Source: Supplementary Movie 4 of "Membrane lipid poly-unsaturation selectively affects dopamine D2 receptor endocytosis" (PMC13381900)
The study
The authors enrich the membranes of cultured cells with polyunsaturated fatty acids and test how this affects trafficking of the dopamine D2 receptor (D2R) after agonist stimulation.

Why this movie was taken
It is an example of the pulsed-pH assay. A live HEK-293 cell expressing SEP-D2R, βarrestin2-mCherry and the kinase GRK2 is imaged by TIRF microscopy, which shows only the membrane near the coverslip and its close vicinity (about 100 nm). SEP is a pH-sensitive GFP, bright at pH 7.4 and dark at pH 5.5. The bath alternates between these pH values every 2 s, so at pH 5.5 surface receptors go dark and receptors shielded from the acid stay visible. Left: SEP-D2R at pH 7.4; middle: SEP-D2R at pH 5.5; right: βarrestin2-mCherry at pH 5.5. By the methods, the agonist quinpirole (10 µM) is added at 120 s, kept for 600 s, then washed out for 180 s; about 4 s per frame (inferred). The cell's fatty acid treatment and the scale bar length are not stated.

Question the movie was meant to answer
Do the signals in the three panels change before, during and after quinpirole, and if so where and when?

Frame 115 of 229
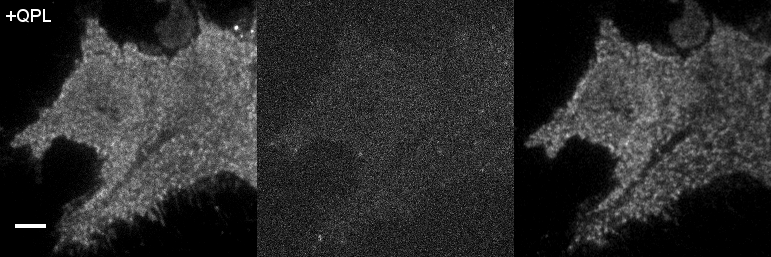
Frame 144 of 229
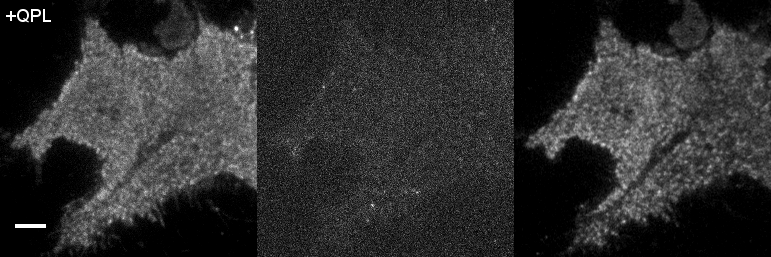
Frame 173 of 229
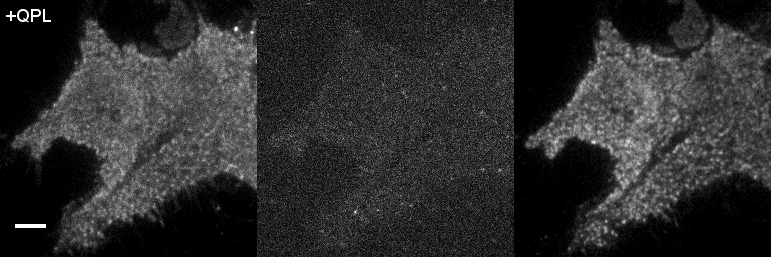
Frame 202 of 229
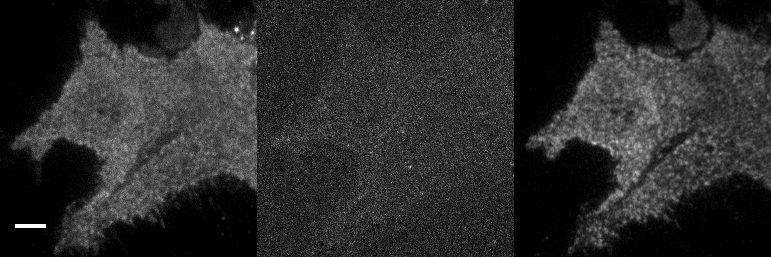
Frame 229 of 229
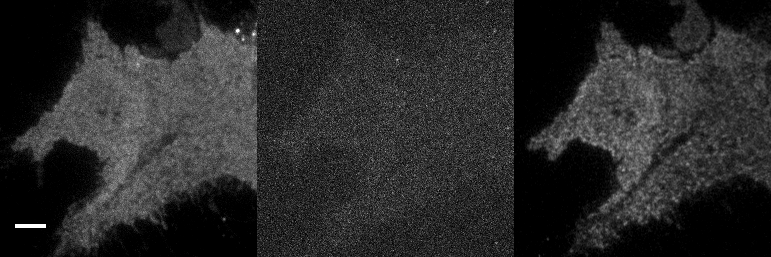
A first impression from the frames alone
Arrestin stays at the membrane after receptor clusters have largely dispersed. Seen: by frames 215-229 SEP-D2R is nearly smooth, yet βarrestin2 remains well above its resting level, partly as soft puncta. Established from other receptors: arrestin can remain at the membrane or in clathrin structures after leaving the receptor that activated it. Inference: D2R with GRK2 may leave a receptor-independent arrestin pool here. Slow agonist loss, or receptor clusters too weak to show against a bright surface background, could give the same mismatch.

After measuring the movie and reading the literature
Arrestin lags behind receptor after the drug leaves
In the one cell filmed, about three minutes after the drug is washed away arrestin at the cell's underside is still well above its resting level while receptor clusters have mostly faded, but the remaining arrestin spots still hold, on average, more receptor than resting spots did.

First, what could not be tested: whether the persisting arrestin is independent of receptor. That needs an antagonist chase, a longer washout or an arrestin mutant. No second D2R washout movie exists, so everything below is one cell.

In that cell, when quinpirole is washed off, receptor clusters fade faster than arrestin leaves the membrane. Arrestin fluorescence rises from about 40 to 81 with agonist and is still 64 some three minutes into washout. All 84 tiles across the cell remain above rest, so it is not special to the upper body. Receptor clustering loses about 70% of its rise. Bleaching would hide rather than create this, saturation is negligible, drift is under a pixel, and a dim round cell in the field returns to its red baseline.

The smooth look of the receptor panel is partly contrast. Arrestin puncta found in even frames were measured in odd frames: their relative receptor excess late is 0.157, half the peak of 0.337 but twice the resting 0.082. Nearly all late puncta have positive receptor excess, but so do resting ones, so that count proves little; 48% clearly exceed random points, against 54% at peak. So receptor remains at arrestin puncta on average; individual receptor-free puncta are not excluded.

The loss is not strictly proportionate. Receptor per arrestin at puncta fell 22-29% from the agonist plateau, while it rose or stayed flat in two cells kept in agonist. In the β2AR washout movie it fell 12%, though that receptor barely dispersed. Both puncta signals start to fall together, then separate slightly (0.31 against 0.40 remaining), and both are still falling at the end. Resting red texture could explain part of that gap. The mean arrestin signal, however, is flat relative to receptor for the last 16 frames. Some persisting arrestin is therefore probably diffuse, and could sit on lipid, adaptors or unclustered receptor; the movie cannot separate these.

The best explanation, inferred, is unfinished reversal. Quinpirole recruits arrestin to D2R at about 28 nM, so 10 µM must be diluted some 350-fold before half the effect is gone, and GRK2 raises the receptor's sensitivity to dopamine. A receptor-independent pool is possible, about one in five.

The paper plots part of this: Fig. 7C is a kymograph of this movie through washout, with both channels weakening. I found no quantified comparison in the passages read; Fig. 8 and the supplementary figures were not viewed. That arrestin can outlast its receptor in clathrin structures is known for other receptors, here only by citation. The nearest paper I opened shows D2R-arrestin recruitment that stabilises under agonist. What is left is a modest one-cell washout case.

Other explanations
1. Arrestin held without its receptor (on lipid or clathrin/AP2), the first reader's reading: about 20%. For: mean arrestin keeps 55-60% of its rise, arrestin puncta 0.40-0.45, receptor clusters about 0.3; ratio per punctum falls; about half the late red puncta are not clearly above random points in green. Against: that last fraction is similar at peak (48% against 54%), mean receptor excess is still twice rest, and early decay is shared. A diffuse pool cannot be assigned to lipid or receptor. 
2. Measurement dilution: red has a resting texture with low green contrast, and as clusters fade it weighs more. For: relative green/red late (0.41, 0.47) has come near rest (0.28, 0.42); scaling that texture with mean red, my hand estimate from a check gives residual cluster variances of about 0.21 green and 0.27 red, nearly equal. About 15% as the whole account of the puncta mismatch. Against: it does not explain the mean. 
3. Closer adhesion or focus: about 5%. Against: green does not rise comparably and the dim round cell returns to baseline; the anticorrelated channel fluctuations in washout are unexplained. 
4. Display contrast alone: rejected, the decoded values show the mismatch.

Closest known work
Nearest paper opened: PMC7503597 (passages), time-resolved arrestin2 recruitment to D2R that stabilises under agonist, unlike D1R; no washout in the passages read, no imaging. Left as new: the washout phase of receptor and arrestin imaged together at the membrane, in one cell. PMC10605370 (opened, passages): GRK2 strengthens D2R arrestin recruitment and internalisation; no washout hit. PMC12032866 (opened, passages): decay of D3R-arrestin after antagonist depends on agonist. PMC11615292 (opened, passages): PIP3-dependent arrestin recruitment, PTH receptor. PMC9681205 (opened, passages): only references. PMC13381900 is the source. Conceptually nearest but NOT opened: Eichel 2016, PMC4767649 (not in the open collection; title says arrestin signals from clathrin structures after GPCR dissociation); Eichel 2018, PMC6058965, and Grimes 2023 (known from the source paper's summary); Janetzko 2022, PMC10030194 (title). Whether any of these includes D2R or washout is untested.

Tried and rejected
Counting receptor-free puncta by sign of receptor excess: 99% positive late, but 97% positive at rest, so not a discriminating test. First puncta test subtracted the resting image before detection and biased the baseline negative; replaced by registered split-frame detection. Low/high pixel split suffers regression to the mean; not used. Exponential fits gave a poorly constrained mean plateau (0.23±0.28); not used. Movie 2 background mean failed (nan), only cluster measures used. Movie 1 channels were offset by 2 px, so its a check values are superseded by a check. Movies 3 and 5 not opened: Movie 3 is described as before and during QPL only, Movie 5 as TfR without agonist.

